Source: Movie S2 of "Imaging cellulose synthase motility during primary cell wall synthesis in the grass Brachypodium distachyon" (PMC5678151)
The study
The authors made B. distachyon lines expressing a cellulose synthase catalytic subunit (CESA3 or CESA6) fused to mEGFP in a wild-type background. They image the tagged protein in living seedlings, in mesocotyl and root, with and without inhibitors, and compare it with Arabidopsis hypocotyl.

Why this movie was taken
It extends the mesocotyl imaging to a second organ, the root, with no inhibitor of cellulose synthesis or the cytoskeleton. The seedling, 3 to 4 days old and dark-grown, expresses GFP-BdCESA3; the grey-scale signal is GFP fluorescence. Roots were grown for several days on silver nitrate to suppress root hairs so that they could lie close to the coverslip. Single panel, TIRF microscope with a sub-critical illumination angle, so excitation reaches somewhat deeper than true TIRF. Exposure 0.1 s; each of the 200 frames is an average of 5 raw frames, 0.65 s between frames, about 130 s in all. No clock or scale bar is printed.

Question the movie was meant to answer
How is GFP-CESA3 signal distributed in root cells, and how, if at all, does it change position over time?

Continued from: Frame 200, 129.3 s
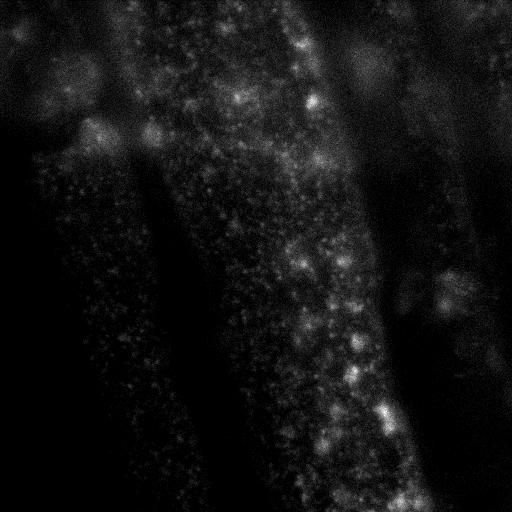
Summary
GFP-CESA3 occupies two pools that move on different time scales. Fine puncta crowd the cortex, probably as synthase complexes in the plasma membrane. Larger, brighter bodies, probably Golgi and other secretory or endocytic compartments, move through the cytoplasm just beneath, entering, leaving, pausing and regrouping within seconds. A large group gathers at the central cell's left flank by 14.9 s and breaks up by 17.6 s. One body runs down that cell from 44.9 s, pauses at 48.8-50.1 s and runs again to about 55 s, at roughly 1 µm per second if the cell is about 15 µm wide, as expected of actin-myosin. Others go up: a left-flank group after about 25 s, bodies along the same flank at 81.9-88.4 s, and one low body at 124.8-129.3 s. The upper-left cell fills suddenly at about 91 s.

The puncta glide nearly 200 times more slowly. By 64.3 s they have separated into two populations moving in opposite directions along the cell's length, at about 0.3 µm per minute on the same scale. In other plants, polymerisation drives complexes along bidirectional, microtubule-aligned tracks (PMC10656550). Delivery of compartments to the membrane was not demonstrated.

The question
The movie answers it. The distribution is clear at 0.0 s: dense cortical puncta plus larger bodies clustered unevenly within and between cells. Both pools change position. Fast traffic is clearest at 44.9-55 s and 124.8-129.3 s, although movement in depth mimics some of it. Slow gliding is invisible over a few seconds but plain when frames about a minute apart are compared: most followed puncta shift lengthwise, some up and some down, in left and central cells alike, which excludes drift. The study's untreated and latrunculin-treated mesocotyl movies show the same two-way separation; its movie with the synthesis inhibitor DCB does not, even after three minutes. Gliding in the root is therefore probably synthesis-driven, though DCB was not tested in this organ and the absolute speed depends on the assumed cell width.

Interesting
First, compartments repeatedly gather at one left-flank site (15.6, 55.9, 65.6, 73.4, 95.5, 100.1, 106.6, 122.2 s), and several masses shift up the flank as they fade. It may be a station on an upward transport lane, at an actin junction or in thicker cytoplasm. I am confident of the recurrence but not of its cause; fast z-stacks with actin and Golgi markers, then actin depolymerisation in root, would test this.

Second, some puncta do not glide. The transverse row stays in place at least from 28.6 to about 60 s while its neighbours move lengthwise. These may be paused complexes or docked vesicles. Confidence is moderate; microtubule and vesicle-tethering markers would distinguish them.

Third, some bodies look ring-like (10.4-14.9, 80.6, 127.4 s), as GFP-CESA3 in Arabidopsis Golgi typically does (PMC4906169). I am moderately sure; cis- and trans-Golgi markers with super-resolution imaging would test it.

Fourth, the left cell dims to about a quarter of its starting brightness, more than the central cell. Bleaching of resident complexes probably contributes, but the difference between cells suggests a change in depth or supply too. Confidence is low; varying the laser dose, with FRAP and a membrane marker, would separate these.

